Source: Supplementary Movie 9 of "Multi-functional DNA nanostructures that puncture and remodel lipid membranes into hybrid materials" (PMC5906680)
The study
The authors build small DNA nanopores (about 9 nm high, 5 nm wide) carrying cholesterol anchors, add them to artificial lipid membranes, and follow single pores by fluorescence microscopy to learn how they interact with the bilayer. There are no cells; the membrane is a DOPC bilayer resting on a polymer cushion on glass.

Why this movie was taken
Some preparations contain thin lipid tubes on the surface of the flat membrane, and the authors wanted to examine the relation between the two. The membrane was incubated with 5 pM of pores with three cholesterol anchors, each labelled with one Alexa Fluor 647 dye (NP-3C), and imaged by TIRF microscopy. Grey is taken to be the raw pore fluorescence; the red overlay marks a lipid nanotube and is not a second dye. A blue line, where drawn, is the track of one mobile pore in the flat membrane. Single panel. The description gives 40 frames per second; the printed clock runs from 0 to 13 s. Scale bar 1 µm.

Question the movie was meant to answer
How does a single pore in the flat membrane move when it is close to a lipid nanotube?

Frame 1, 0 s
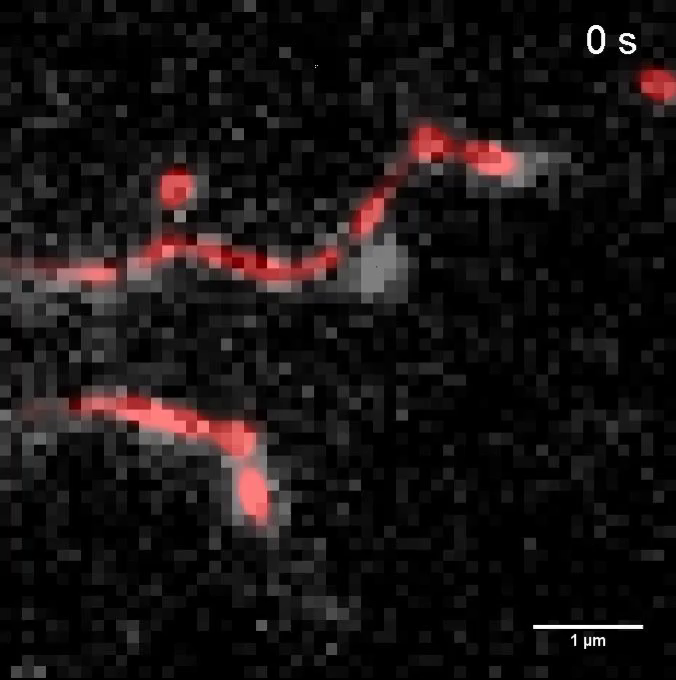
DNA nanopores sit in or on a flat, fluid DOPC bilayer, held by three cholesterol anchors whose hydrophobic groups insert among the lipids and offset the cost of bringing charged DNA to an oily membrane. An anchored pore should diffuse sideways with the lipids, slowed by its anchors, by contact with the cushion if it spans the bilayer, or by membrane defects. TIRF excites only the layer near the glass, and at 5 pM pores should be sparse enough to follow singly. The nanotubes are thin, strongly curved lipid cylinders. If their membrane is continuous with the flat sheet, a pore could pass between them; if they merely lie on it, a pore might slide beneath or be obstructed. The experiment asks which kind of motion occurs.

At the start, one long, kinked nanotube and a shorter one below it cross the membrane. A compact patch of Alexa 647 signal, roughly half a micrometre wide, lies beside the upper tube's bend, and is probably the pore to be followed, though one frame cannot establish mobility or that it is single. Weaker dye signal borders parts of both tubes and their ends, suggesting that pores also associate with tube membrane. No track is drawn yet, so any interaction remains untested.

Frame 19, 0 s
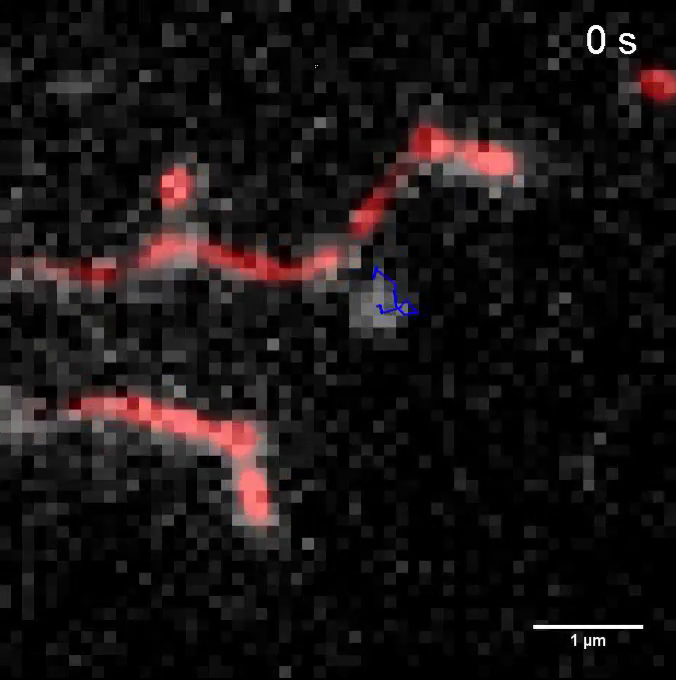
The tracked pore is mobile. It wanders sideways in the flat membrane in short, irregular steps, as expected of an anchored molecule jostled by thermal motion. Starting beside the upper nanotube's bend, it drifts away to about 0.9 µm from the tube, makes a brief sideways loop, and doubles back to end about 0.35 µm from its start. By the printed clock the path covers a little over a third of a second. This gives a very rough diffusion coefficient of 0.05 to 0.1 µm²/s, well below the roughly 1 µm²/s or more typical of free lipids in fluid DOPC. Drag on the anchors or contact with the cushion could account for that slowness, but one short track cannot separate them.

The pore has neither joined nor crossed the tube, and its turns away from it may be chance, so neither attraction nor a barrier is shown yet. Dye signal along both tubes shifts in patches that outlast single frames, probably from pores moving there.

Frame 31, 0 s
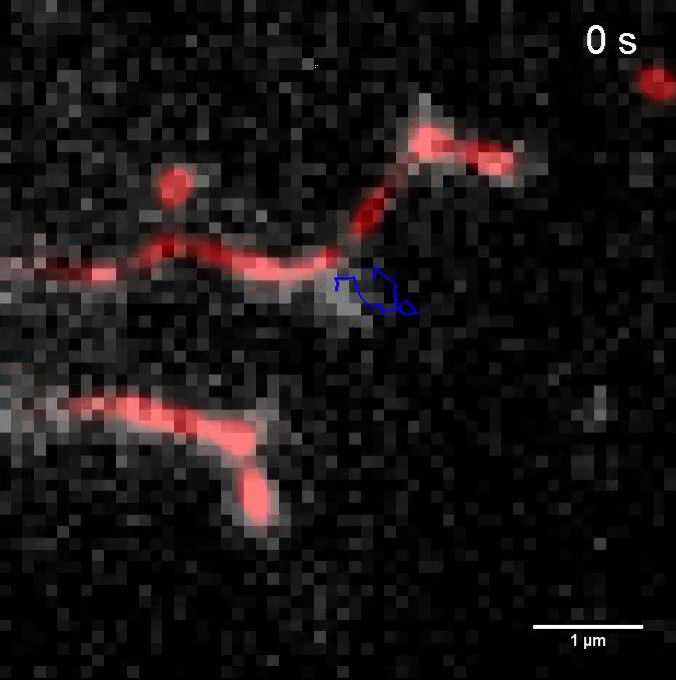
The pore's random walk has carried it back to the upper nanotube, so its earlier drift away was not lasting repulsion. It first moves sideways and toward the bend, then runs briefly alongside the tube's edge, and finally takes a short step back into the flat membrane. Its net shift of about 0.4 µm in roughly a quarter of a second is somewhat faster than before, but still plausible for diffusion given how few steps there are.

At its closest the track comes within about 0.2 µm of the tube, below what light microscopy resolves, so the pore may have touched the tube's base or only passed nearby. It has not visibly entered, crossed or stuck. One turn beside the tube could mean an obstacle, or simply chance; repeated turns there would be needed to tell.

Dye signal along the tubes keeps redistributing in patches that outlast single frames, which fits pores moving within tube membrane.

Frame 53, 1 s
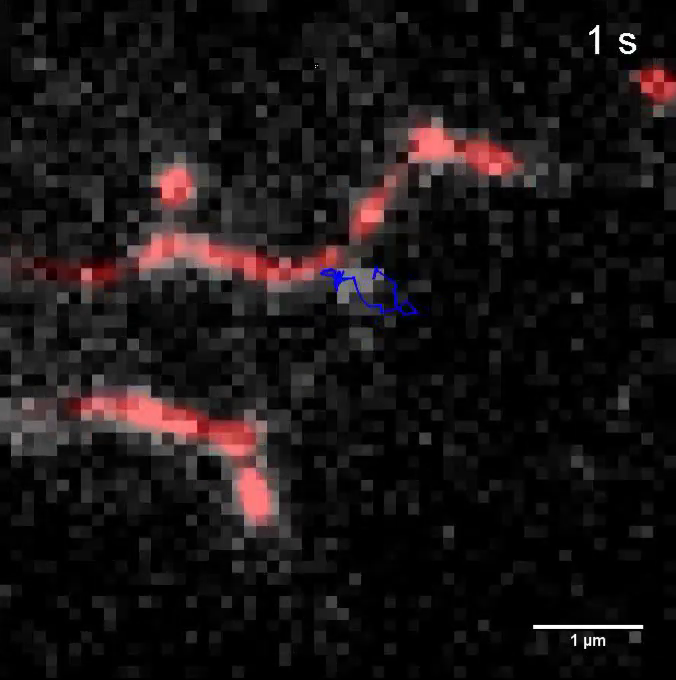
The pore lingers at the upper nanotube's edge instead of wandering off. It steps along the edge, coming to roughly 0.1 µm from the tube's midline, then turns back and makes short, repeated steps over about 0.2 µm beside the bend. With the mobility estimated earlier, free diffusion over this roughly half second would typically carry it about 0.4 µm, so the pore may be briefly held back or obstructed here. A single short walk can also retrace itself by chance, and the smallest steps are probably within localization error.

The pore has now approached the tube and turned back a second time without visibly entering or crossing. That modestly favours an obstacle: probably the tube, or its contact with the flat bilayer, crowds the membrane below. Weak attraction to the edge would also keep it nearby. By the end, its dye signal lies slightly away from the tube, so it has not been immobilized there.

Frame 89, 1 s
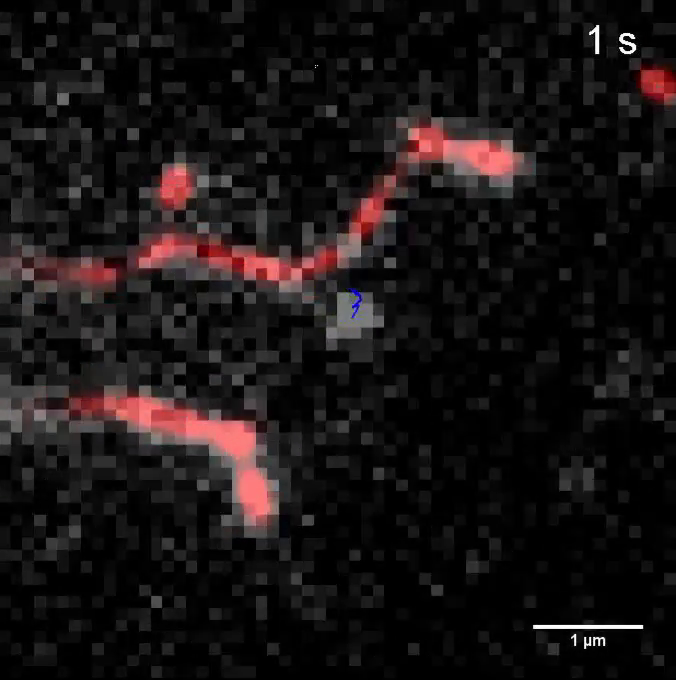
The pore stays at the upper nanotube's bend for most of this interval, then leaves on the side it came from. Its dye signal moves back up against the bend, even into the thin stretch of tube there, while its track only adds more short steps to the same knot. The old track then ends, and a new one starts about 0.3 µm from the tube and runs about 0.25 µm out into the flat membrane. This is probably the same pore, lost when its signal merged with dye on the tube, but the link is inferred.

Remaining within 0.2 to 0.3 µm for roughly a second strengthens the case for transient holding, because an obstacle alone would still let the pore diffuse away. Release shows that any attachment is reversible. Crowding, a membrane defect or weak binding at the tube's contact could all cause it. Brief entry into the tube cannot be excluded at this resolution, but no crossing is seen.

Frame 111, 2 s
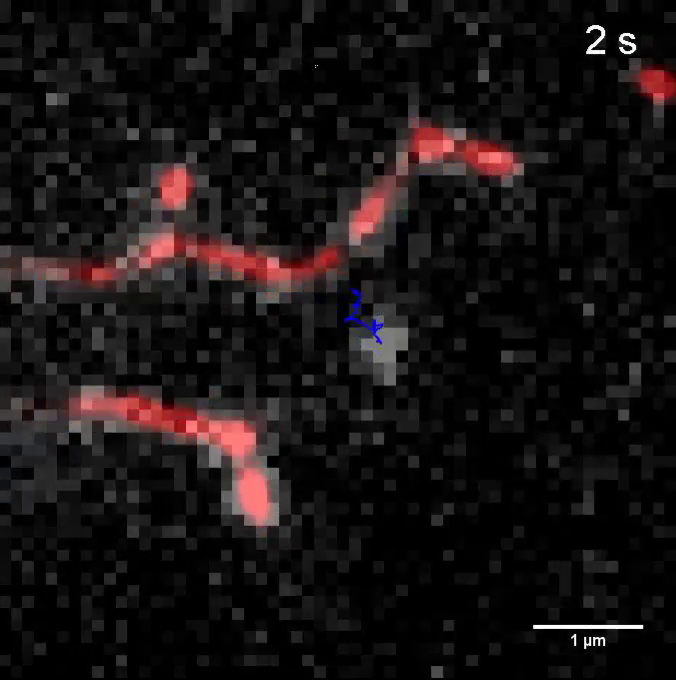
The pore keeps diffusing away from the upper nanotube, so its release has carried it back into open flat membrane rather than straight into another encounter. After a small sideways step, it makes one fast move of about 0.25 to 0.3 µm in less than a tenth of a second. It then slows into a knot of short steps about 0.1 µm across, before edging farther out to roughly 0.8 µm from the tube. Its net shift of about 0.35 µm in roughly half a second again gives about 0.05 to 0.1 µm²/s, so the pore's overall mobility after contact seems unchanged.

The new knot lies well clear of the tube, which weakens my earlier case for holding at its edge: similar pauses can arise in flat membrane by chance, or probably through brief cushion contact or small defects. The pore's lingering at the bend was longer, so a tube effect remains possible. No new contact tests it here.

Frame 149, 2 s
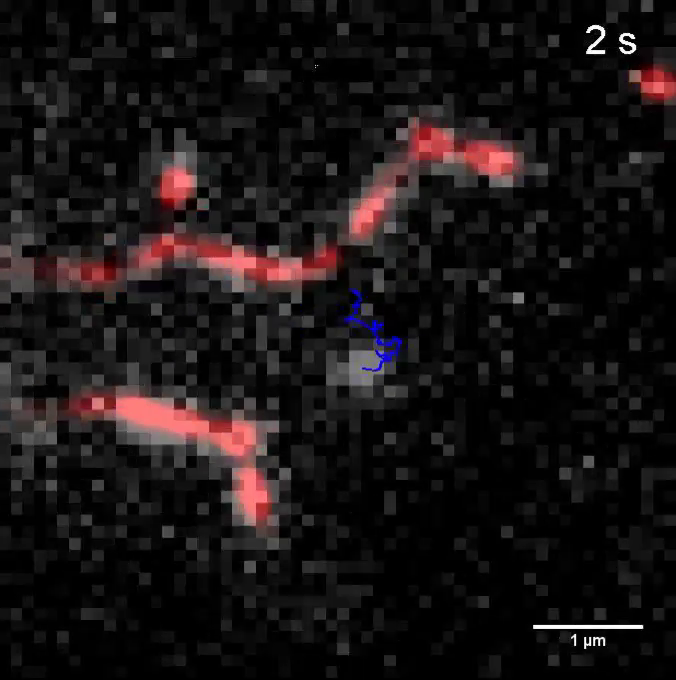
The pore keeps to a small patch of flat membrane for most of this interval, doubling back in short steps over roughly 0.2 to 0.25 µm. It first edges sideways, turns, retraces most of that distance and loops there, then makes a longer final move toward the side facing the lower nanotube. Its net shift is only about 0.3 µm in under a second, and it ends about 1 µm from either tube.

Lingering this far from both tubes matters as a comparison: the pore can remain local without tube contact, so the dwell at the bend is even weaker evidence for holding there. Chance alone could explain it, or probably cushion drag or small bilayer defects.

In the lower tube, dye signal strengthens along the shaft as the end swelling dims. This suggests that pores are redistributing within tube membrane, possibly faster than the tracked pore moves in the flat sheet, though individual pores are not resolved there.

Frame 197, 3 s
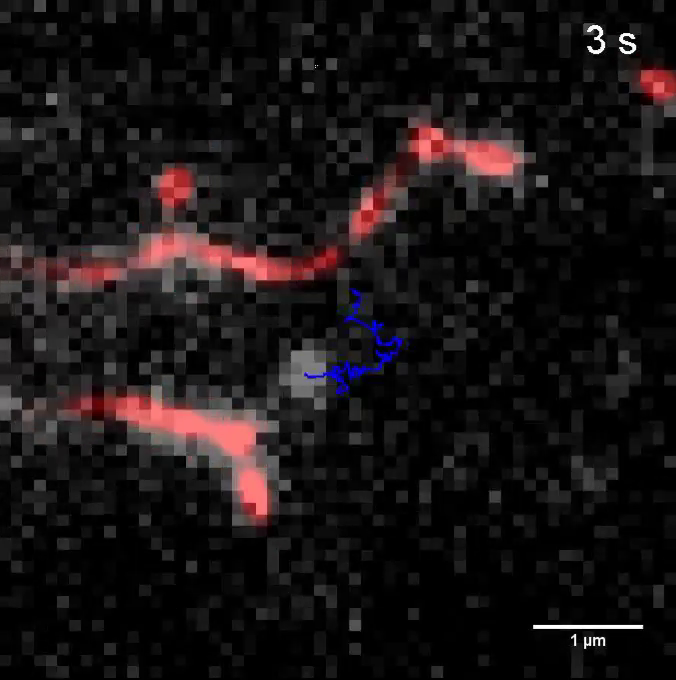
The pore keeps diffusing through the flat membrane and has now crossed part of the gap between the tubes, ending about 0.75 µm from the lower nanotube's corner, nearer to it than to the upper tube. For most of the interval it works over a patch roughly 0.3 µm across, including a short detour that it then retraces. In the last fifth of a second or so it leaves with a nearly straight run of about 0.25 µm toward the lower tube's side.

That run need not mean attraction: at about 0.07 µm²/s, the mobility implied by its net shift of roughly 0.5 µm in about a second, a diffusing pore typically covers such a distance in that time. Slow patches followed by longer moves thus recur well away from any tube, probably from chance or uneven cushion drag. The lower tube remains untested as an obstacle. Dye signal there still fluctuates along the shaft without a clear direction, so my earlier suggestion of redistribution from the end swelling stays tentative.

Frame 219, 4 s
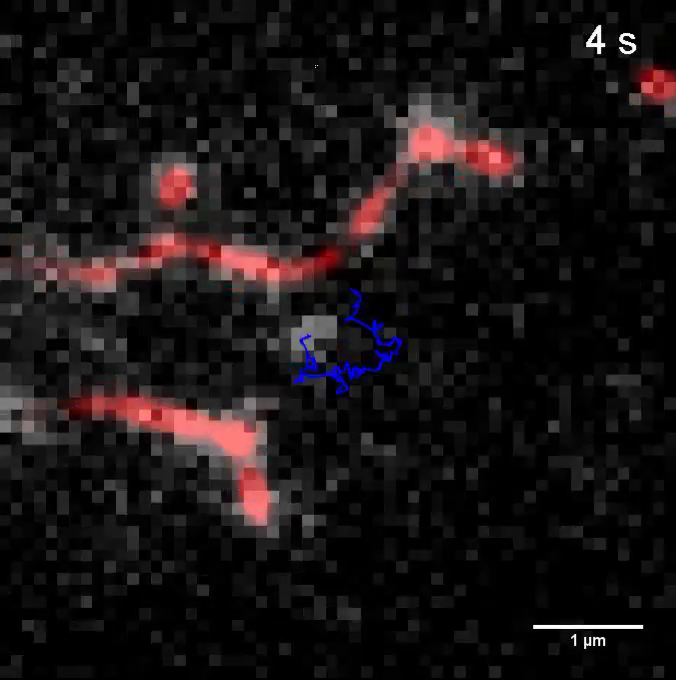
The pore turns back before reaching the lower nanotube, so its earlier straight run did not reflect attraction to that tube. It continues briefly outward to about 0.6 µm from the tube's corner, then reverses and takes short, looping steps over roughly 0.2 µm. A faster move of about 0.2 to 0.25 µm then carries it toward the upper tube, and it ends about 0.6 µm from that tube and 1 µm from the lower one. Because the reversal happens well short of contact, it is ordinary diffusion and tells us nothing about whether the lower tube is a barrier. The net shift of about 0.35 µm in roughly half a second matches the mobility estimated before, again with a slow patch followed by a longer step.

Late in the interval, dye signal strengthens around the upper tube's far kink, well over a micrometre from the tracked pore. Another pore probably moves or lingers there, but whether it is in the tube or the flat membrane beside it is unresolved.

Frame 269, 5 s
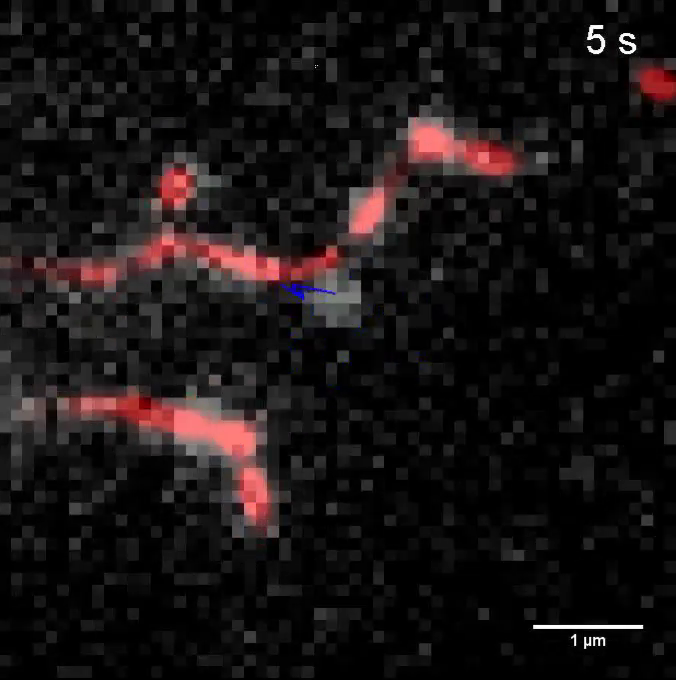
The pore reaches the upper nanotube again and turns back along its near side, its third close approach with no visible crossing. For most of about a second it makes short, looping steps, climbing to about 0.3 to 0.4 µm from the tube and partly retracing. It then moves in to about 0.1 µm from the tube's midline, below optical resolution, so it may have touched the tube's base. The drawn track breaks there and is later redrawn, but the pore's dye patch can be followed from frame to frame, so it is very probably one pore.

From there the pore slides sideways along the near edge toward the bend, roughly 0.4 µm in about a fifth of a second. The track draws most of this as one straight jump, but its dye moves over in several smaller steps, so the line bridges missed positions and gives no sign of faster travel in tube membrane.

Repeated return to the same side fits a barrier better than lasting capture, since the pore again leaves quickly, ending about 0.3 µm from the bend. Three approaches by probably one pore remain modest evidence.

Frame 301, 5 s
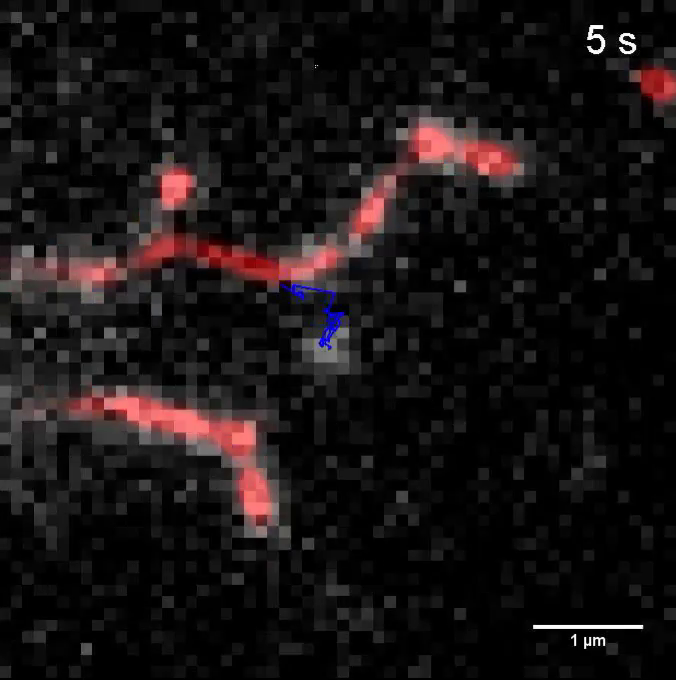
The pore leaves the upper nanotube's bend again on the side it came from, so its third encounter also ends in release without a visible crossing. It moves outward by roughly 0.4 µm in about a quarter of a second, then shuttles back and forth along a narrow patch about 0.3 µm long. Its returns toward the tube stop about 0.5 µm short, too far for contact, so they are ordinary wandering rather than further rebounds. A net shift of about 0.45 µm in 0.65 s gives roughly 0.08 µm²/s, so its mobility after contact is again unchanged. The slow patch adds to those seen in open membrane, probably from chance or cushion drag.

Meanwhile dye signal fades along the tube's shaft and strengthens at the bend while the tracked pore is well away. Other pores therefore probably occupy and move within the tube, so brightening at the bend alone does not show that the tracked pore is there.

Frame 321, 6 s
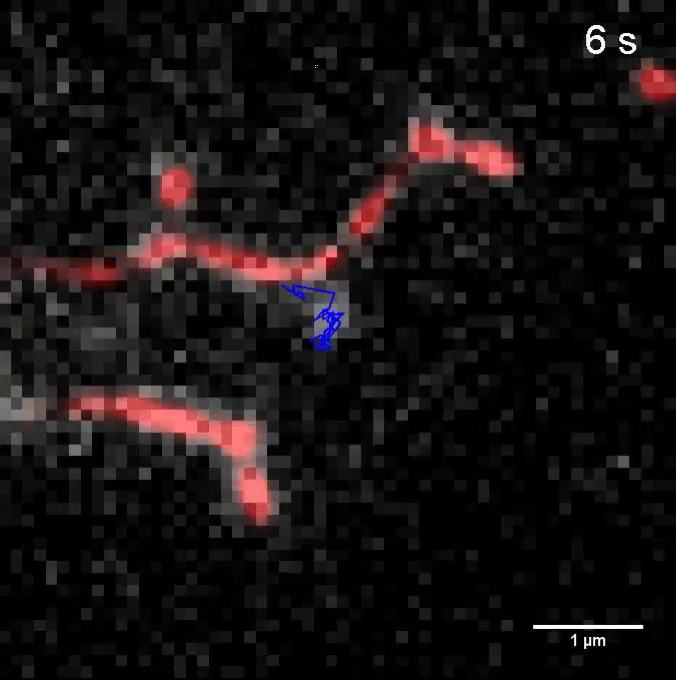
The pore reverses again and comes back to the upper nanotube's bend, its fourth close approach, then retreats on the same side. It makes a small loop at the far end of its patch and returns over the ground it has just covered. Its dye then spans the gap to the bend for about a tenth of a second, its centre passing within roughly 0.15 to 0.25 µm of the tube's midline, before it falls back to about 0.4 µm. The drawn track does not follow this step and stays farther out. The net shift of roughly 0.3 µm in 0.4 s fits the earlier mobility, so no pull from the tube is needed.

The bend's own dye is bright at the same time, which could draw the apparent position toward the tube, so contact is likely but not certain. The visit is too brief to suggest holding, and no signal emerges on the far side.

Signal on the tube passes between bend and shaft within a tenth or so of a second, first fading on the shaft and then returning, which fits pores going back and forth in the tube membrane rather than a directed shift.

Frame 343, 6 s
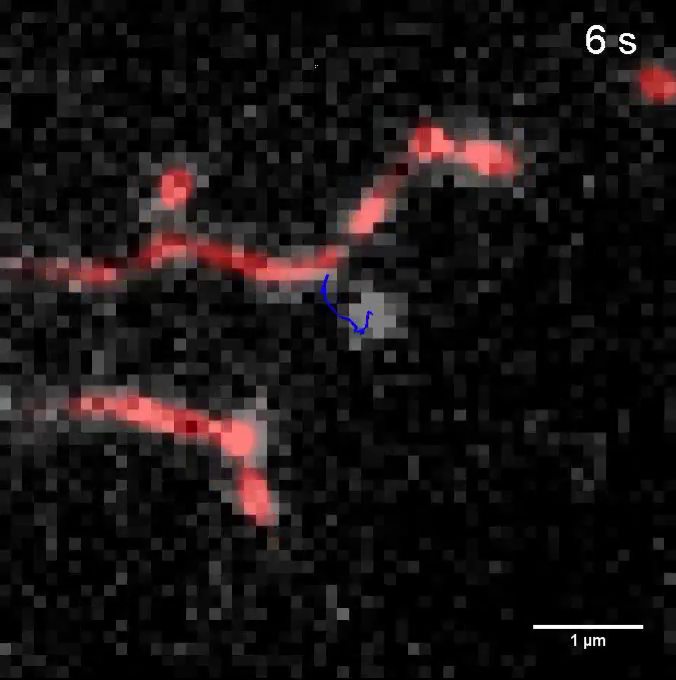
The pore hovers close to the upper nanotube's bend and is released again on the same side, with no visible crossing. For the first tenth of a second or so its dye patch is centred roughly 0.25 to 0.35 µm from the tube's midline, with its edge reaching the bend. The old track ends and a redrawn one begins about 0.15 µm from the midline, where the pore's dye had been about a quarter of a second earlier, so this is probably the end of the fourth approach rather than a separate contact. The pore then moves away along a smooth curve, its dye covering about 0.4 µm in roughly a fifth of a second, pauses in tiny steps, and finally turns back by about 0.2 µm, ending about 0.6 µm from the tube.

The outward run is faster than its average mobility predicts but within the spread of a random walk, so it need not mean repulsion. The whole visit lasted only a few tenths of a second, so it does not support holding at the bend. Four returns to one side fit an obstacle, probably the tube's contact crowding the membrane beneath, but contacts below optical resolution leave this unproven.

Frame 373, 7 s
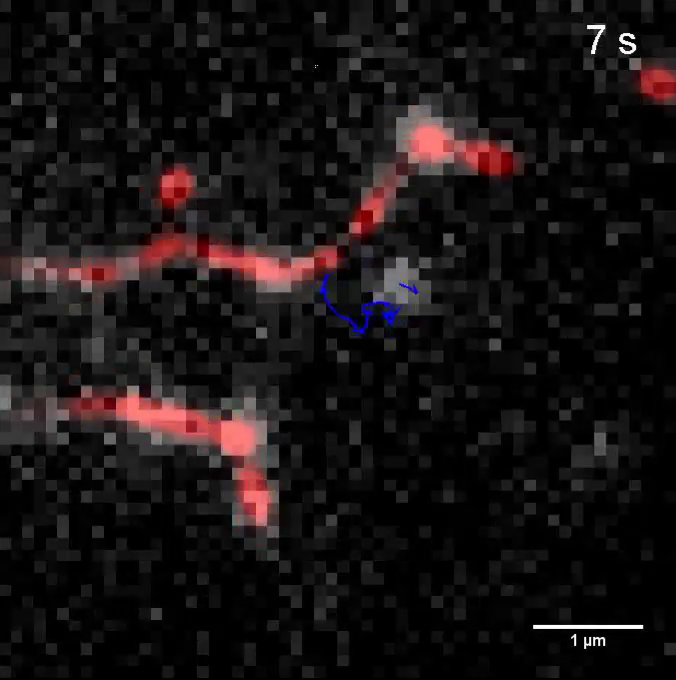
The pore does not return to the upper nanotube this time. It diffuses sideways through flat membrane in front of the bend, staying about 0.5 to 0.8 µm from the tube, so the possible barrier goes untested. It arcs away, winds through short steps over about 0.15 µm, then shifts farther sideways by about 0.2 µm and ends about 0.65 µm from the tube. A net displacement of about 0.4 µm in roughly 0.6 s gives about 0.07 µm²/s, the same slow mobility as before.

The track breaks at the larger shift, although the dye patch there stands alone and is almost certainly the same pore. Dye blinking or one long step probably defeated the linking. A break alone is therefore not evidence of contact.

On the upper tube, dye signal alternates between the far kink and the end segment, again fitting back-and-forth movement of pores in tube membrane, though individual pores are not resolved.

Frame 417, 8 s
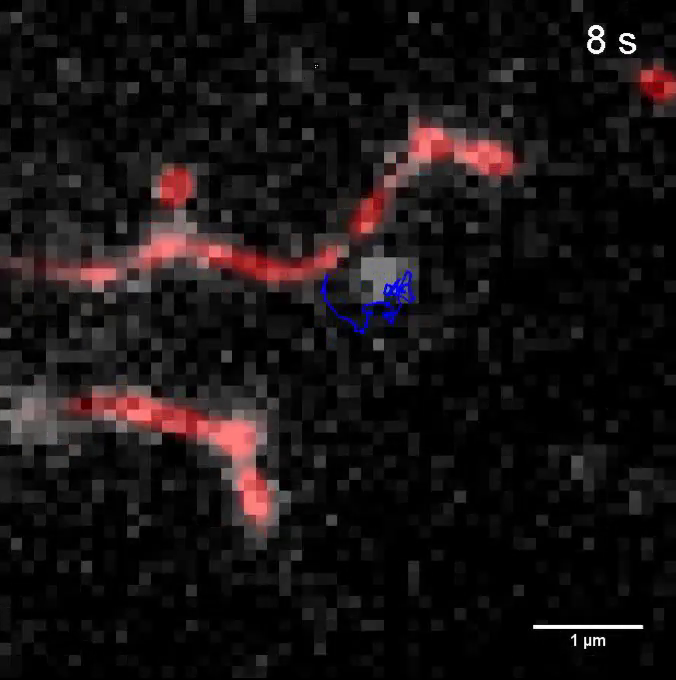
The pore has settled into a small patch of flat membrane in front of the upper nanotube's bend. For just under a second it loops back over its own path within roughly 0.3 µm, about 0.45 to 0.85 µm from the tube. At its earlier mobility it would typically have moved about 0.5 µm, so this is a slow spell. Because the pore never reaches the tube, contact is an unlikely cause. Brief cushion drag, a small bilayer defect or chance are likelier, and part of the looping is probably localization error.

The pore's dye patch twice shifts toward the bend, to roughly 0.5 µm, without the track following, so these are missed positions rather than a fifth contact, and the barrier remains untested. The track now joins across the earlier gap, supporting my view that it followed one pore throughout.

A faint dye spot far from both tubes keeps exactly the same place, as it has since the start, so it is an immobile source, perhaps a stuck pore or dye, rather than a second diffusing one. Dye on the tubes keeps fluctuating without a clear direction.

